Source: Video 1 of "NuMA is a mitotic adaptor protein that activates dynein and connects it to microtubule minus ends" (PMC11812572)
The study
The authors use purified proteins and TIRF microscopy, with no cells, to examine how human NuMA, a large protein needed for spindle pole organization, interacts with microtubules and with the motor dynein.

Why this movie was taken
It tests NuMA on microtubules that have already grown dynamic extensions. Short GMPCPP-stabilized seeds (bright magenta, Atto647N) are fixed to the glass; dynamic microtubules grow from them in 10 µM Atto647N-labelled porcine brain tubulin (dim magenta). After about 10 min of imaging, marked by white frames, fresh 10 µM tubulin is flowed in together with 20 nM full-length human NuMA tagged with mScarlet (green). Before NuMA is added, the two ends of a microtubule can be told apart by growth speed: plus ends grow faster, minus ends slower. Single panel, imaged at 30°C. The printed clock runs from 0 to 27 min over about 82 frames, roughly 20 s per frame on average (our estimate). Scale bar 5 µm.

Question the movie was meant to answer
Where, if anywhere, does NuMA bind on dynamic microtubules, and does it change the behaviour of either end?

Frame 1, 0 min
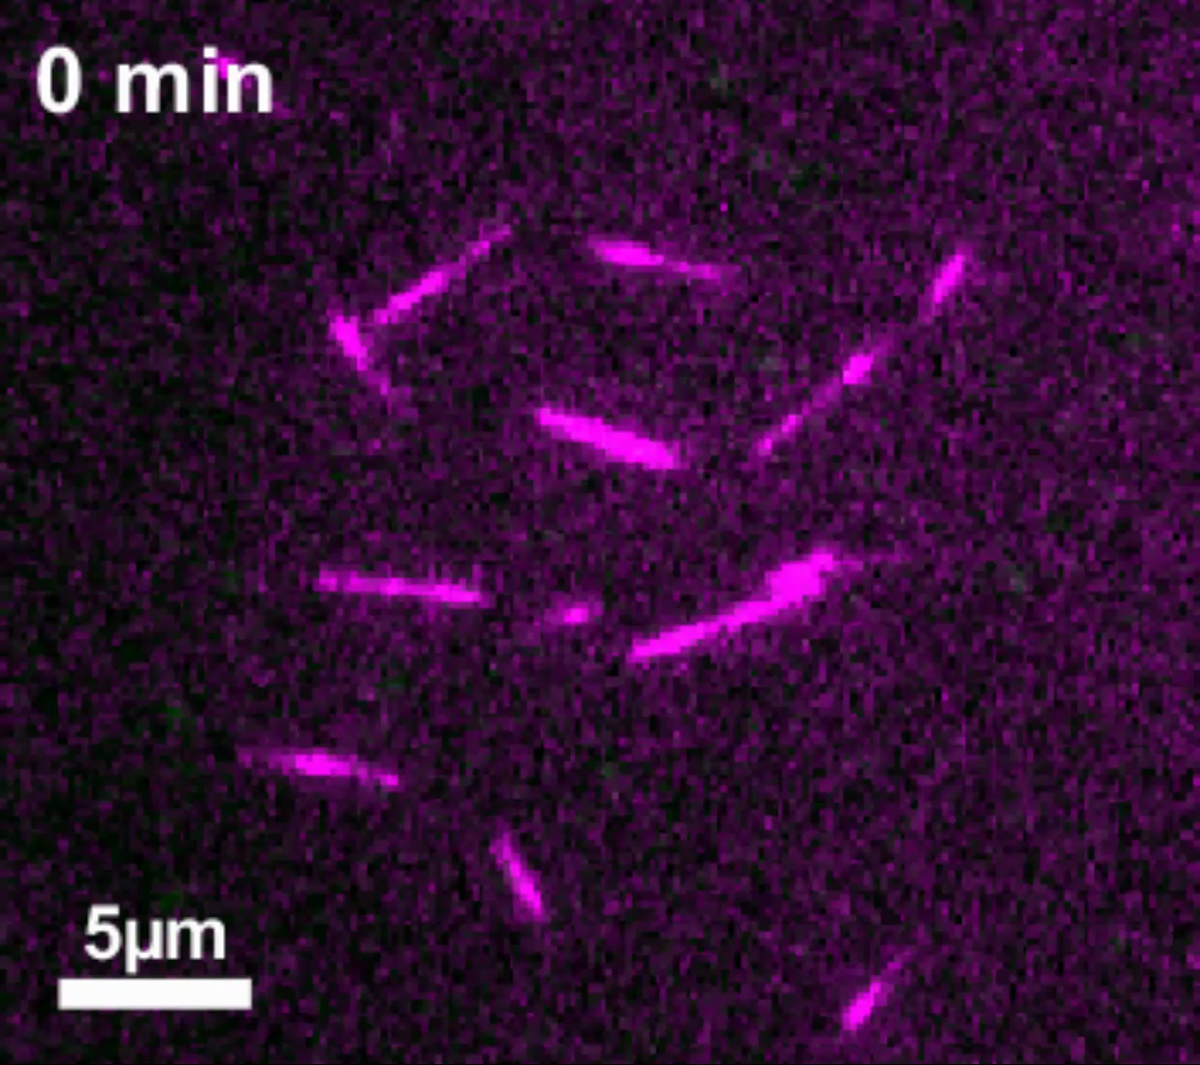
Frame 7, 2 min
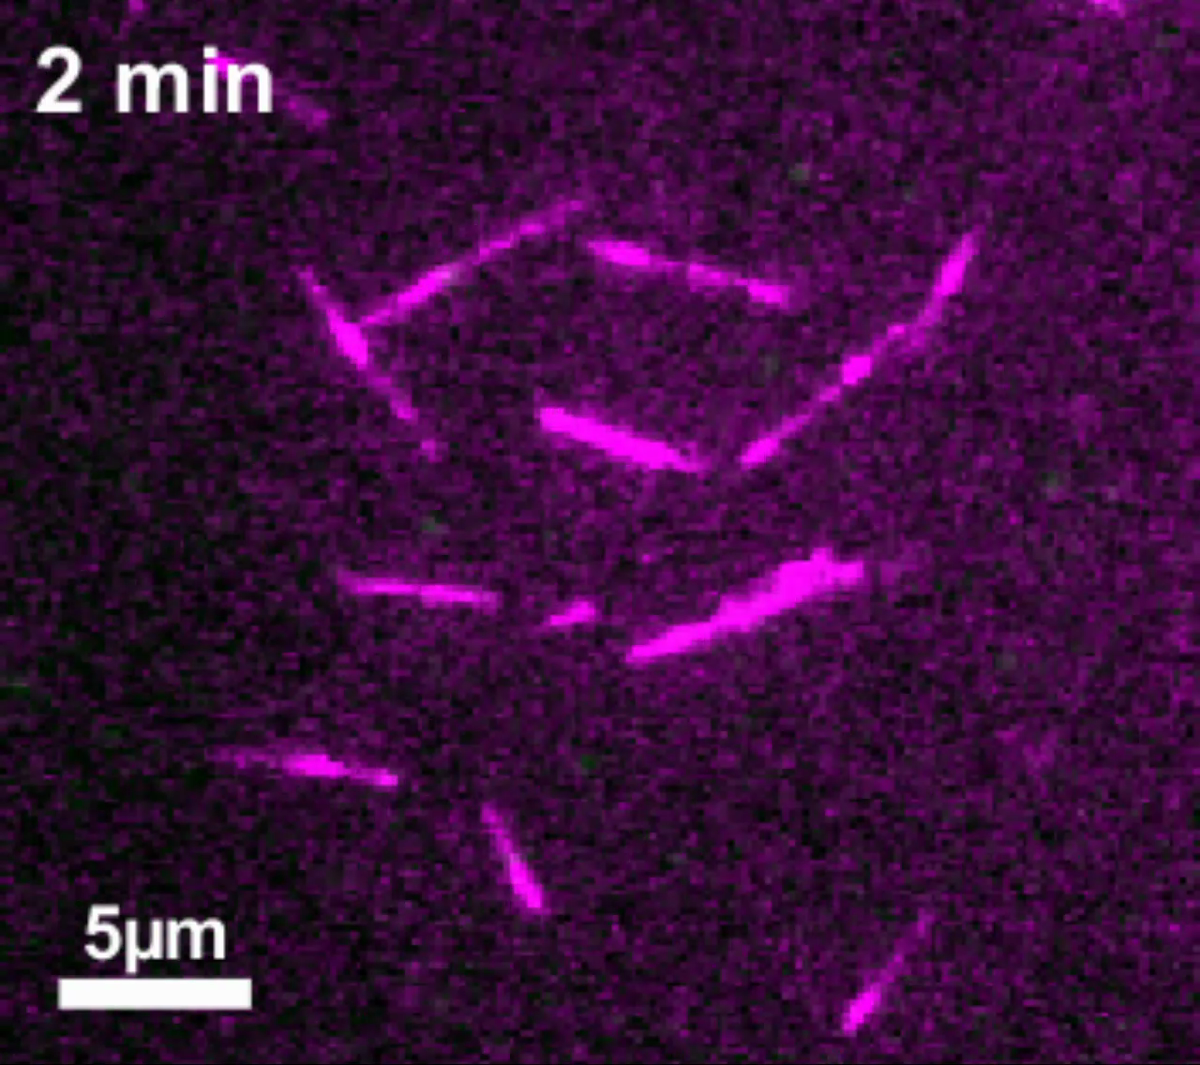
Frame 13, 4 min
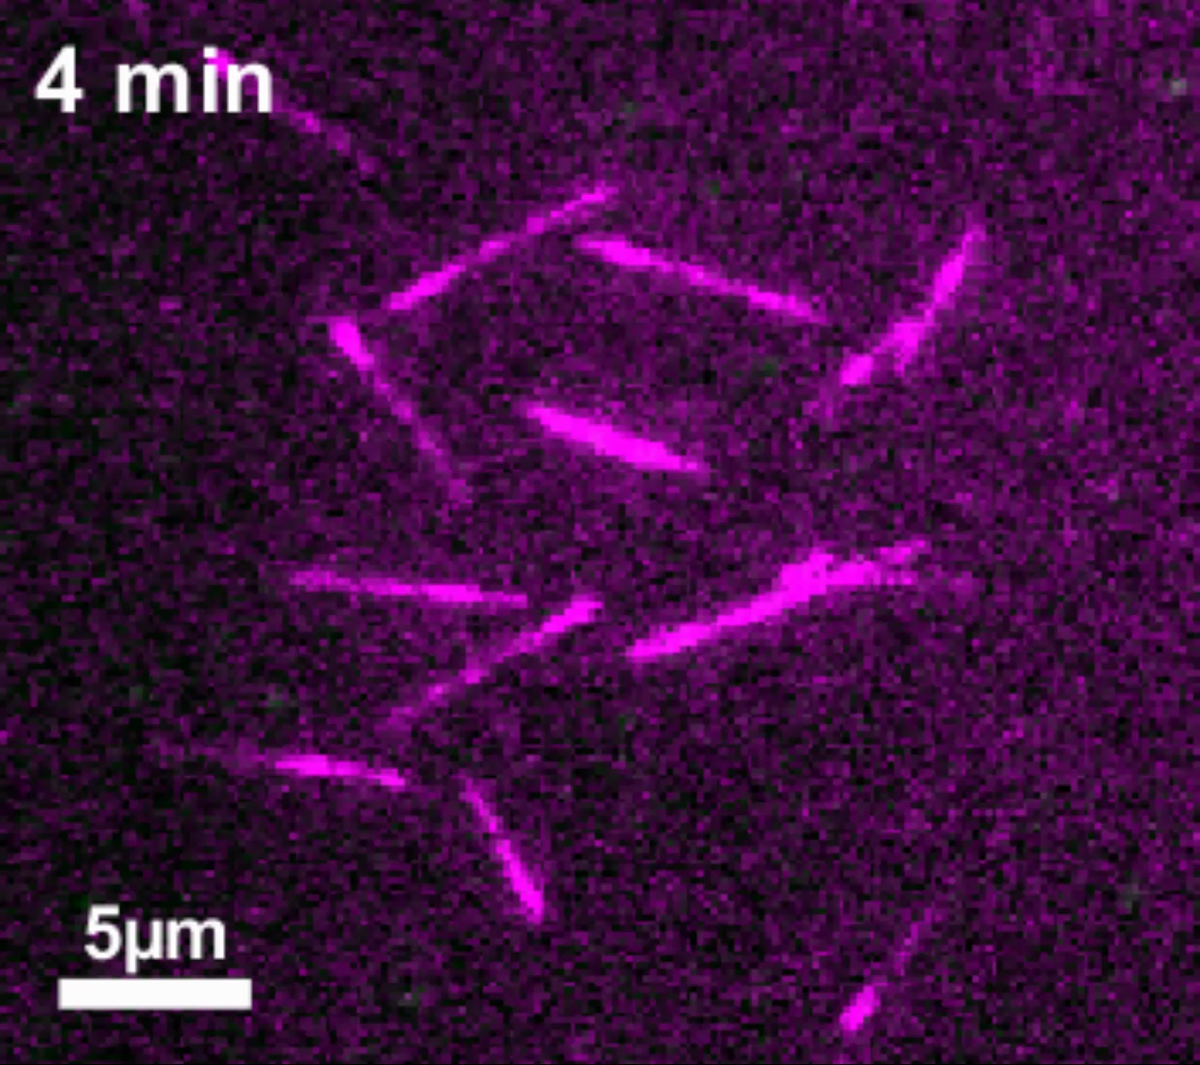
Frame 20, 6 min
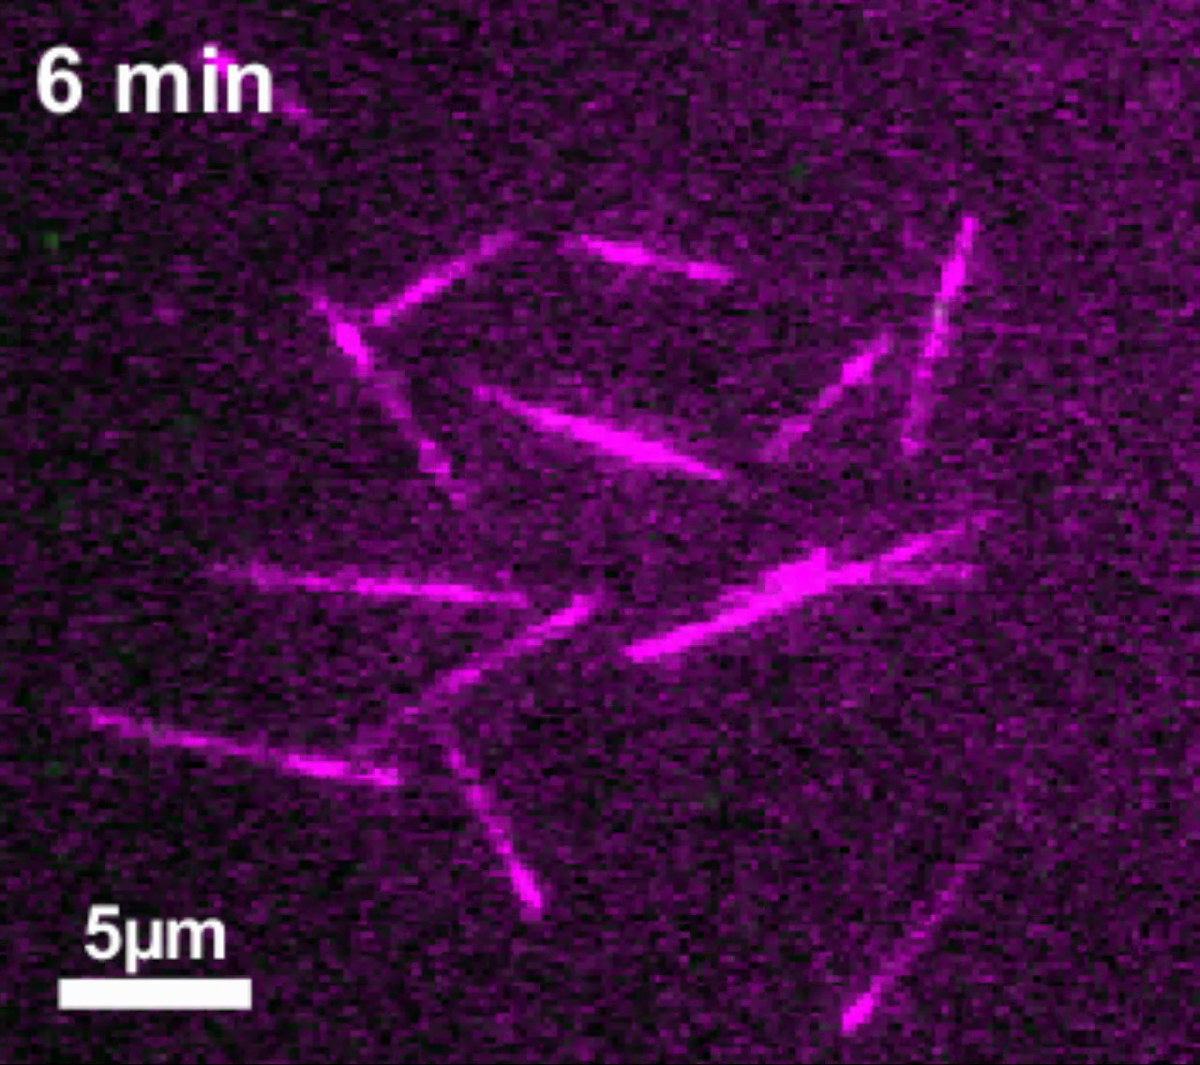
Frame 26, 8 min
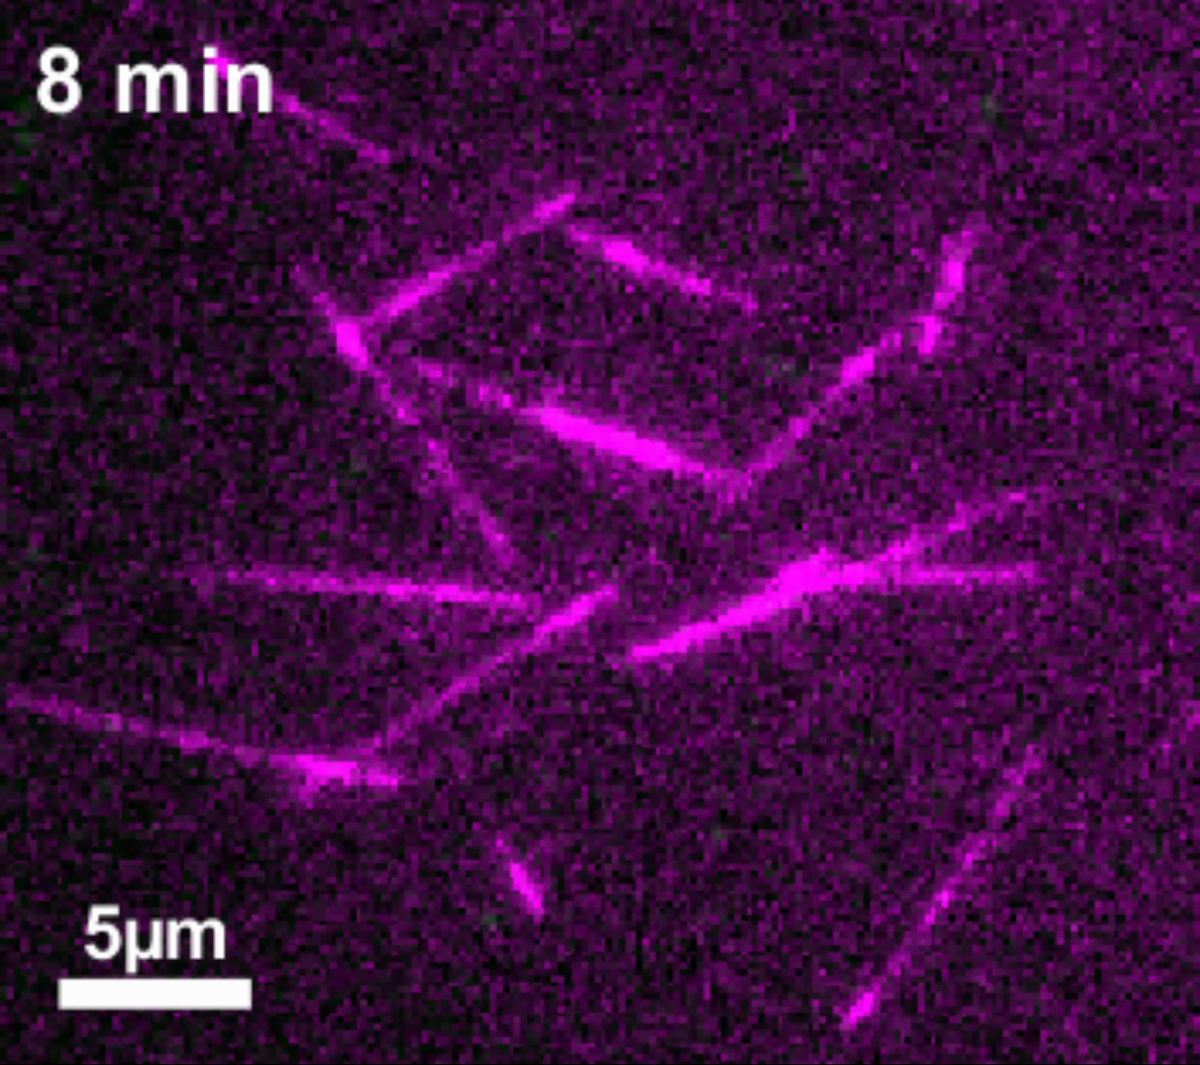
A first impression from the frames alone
A bundle end that was silent for 10 min before NuMA carries a NuMA spot and then starts growing at a plus-end rate. Seen: this end stays at the same place in every baseline frame shown (1 to 30). NuMA appears exactly at it by frame 40 and is still there around frames 44-51. From about frame 54 an extension grows past that position, gaining roughly 2.7 µm by frame 63 (about 0.7 µm/min). It collapses to the old end by frame 68 and regrows from about frame 72. A second faint spot lies near the new tip around frame 56. Known: the bundle probably holds several microtubules, perhaps of opposite polarity. Inference: either a blocked or glass-stuck plus end was released after the exchange while a neighbour's minus end kept the NuMA, or a NuMA-marked end escaped arrest. The earlier notes treated this simply as a free end and did not remark that it never grew before NuMA.

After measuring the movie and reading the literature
Hidden filament tips complicate one bundle end
In one bundle, an end that looked still for ten minutes later grew beside a weak NuMA spot, and because other filament tips were already moving unseen inside the bundle, this is most simply ordinary fast-end growth and not evidence that a NuMA-capped end escaped arrest.

The claim concerns one bundle in one movie. It could not be tested in the two other movies opened, which have no before/after design, and there is no mock flow-in, so the cause of the late start is untested.

What the reader saw is there. The bright edge at the lower left is still in 30 of 30 baseline frames. After NuMA a green spot sits on it, clearest in frames 40-58. An extension then grows to about 3 µm by frame 64, vanishes by 66 and regrows from about 70. In the first episode the tip was fitted in 12 of 12 frames and moves at 0.67 ± 0.05 µm/min, a plus-end speed by the paper's values. The second episode is slower or stalls, with estimates from 0.29 to 0.69 µm/min.

Still frames could not show that this edge is not simply one microtubule end. Integrating across the bundle reveals a tip moving towards it before NuMA, at 0.64 µm/min, and an earlier one that collapses at frames 9-10. The motionless bright seed masked leftward growth.

Two ordinary readings remain and I cannot separate them. A neighbour's plus end may have grown past the edge. Or a seed edge near the same place may have started late. The small interior loss when the extension collapses, and prompt regrowth at the edge, lean towards the second, but the interior test proved weak: a visible neighbour collapse after NuMA barely exceeds the no-event scatter. The interior front after NuMA is poorly constrained. Precedent is also thin. Of seven other seeds kymographed, one began late without NuMA and may be several seeds; one lone seed paused for about ten minutes in NuMA and then grew, with NuMA on its other end, but it had grown earlier. None was a lone plus end silent throughout baseline.

The spot does not require a capped end. It is weaker than the near-ceiling caps in the same bundle and overlaps NuMA on the seed lattice, which the paper reports. It moves with the seed and does not ride the tip.

Escape of a NuMA-arrested minus end is unlikely because the first episode is over three times faster than the uncapped minus-end mean. Of the reader's two readings, 'a plus end beside NuMA that belongs elsewhere' is supported in outline, its release by the exchange is untested, and escape is not supported. The nearest paper opened is the source itself; nothing new is established beyond a caution about reading single ends in bundles.

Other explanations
A. A seed edge at or near s=0 has a plus end that began growing late; NuMA is on the seed lattice (about 40%, inside the 75%). For: collapse stops at s=0, regrowth there within about 4 frames, spot within lattice range. Precedent is thin: of 7 other seeds kymographed, 1 of 7 (d) started late in baseline (about frame 13, about 4 min) and may itself be several seeds, and 1 of 7 (lone k) stayed within about 0.5 µm from frame 37 to about 66 in NuMA and then grew at 0.19 µm/frame, with NuMA on its other end. But k had grown in baseline, so it is a long pause, not a first outgrowth. None of the 7 is shown to be a lone plus end silent for the whole 10 min baseline.
B. A neighbour's plus end grew through (about 35%, inside the 75%). For: fronts inside the bundle. Against: little interior loss at collapse and quick regrowth (weak test).
C. A NuMA-marked minus end escaped (about 6%). Against: first-episode rate about 3.4 times the uncapped minus-end mean, above the single minus-end values plotted up to about 7 nm/s; spot does not ride the tip. The slower second episode (0.29-0.69 µm/min) is less decisive, since its low estimates fall near that upper range.
D. A blocked plus end released by the exchange or by unsticking (about 13%). Untested: no mock flow. Against: main growth begins about 5 min after exchange, and the swing at 66-68 follows growth. The small tip at 41-47 is earlier and compatible.
E. Drift, focus or compression (about 3%): 12 of 12 frames have a clear edge; frames 37-38 are broadened.
F. A landed filament (about 3%): growth is gradual from the end.

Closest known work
Nearest, opened: PMC11812572 (source). Same: movie, minus-end capping, growing plus ends, seed binding. Differs: no account of this bundle.
PMC11623564 (opened, passages): NuMA C-terminus nearly stops minus ends with little or no effect on plus ends, and also binds lattice and plus ends; full-length NuMA did not bundle. Differs: no delayed outgrowth in the passages read.
PMC7338055 (opened, passages): assembly from blunt GMPCPP seeds is plotted as cumulative probability over time. Same: start times vary. Differs: no NuMA, and a large proportion of seeds assembled even at 2.45 µM, so it does not explain a 10 min lag at 10 µM.
PMC3260198 (abstract only): GMPCPP-containing islands promote rescue; an analogy for regrowth at a seed edge.
PMC5706958 (abstract only): NuMA at minus ends in cells.
Left as new: nothing established; only the undecided origin of one extension in one bundle.

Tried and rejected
A single line joining interior and exterior after NuMA: 0.12 µm/frame, R2 0.28, not established. Step-fit tip tracking: 0.33 and 0.29 µm/min, replaced by an edge fit on a local background. Lateral separation of spot and extension: 1.2 versus -2.5 px in frames 56-58, too small given pixel size and possible channel offset. The late interior front (s=4.2 at about frame 74) cannot be the second extension, already out at 70. Interior loss at collapse as a decisive test: too weak once its own positive control and no-event SD were measured. Seed h's abrupt change near frame 10 was not counted as late outgrowth.

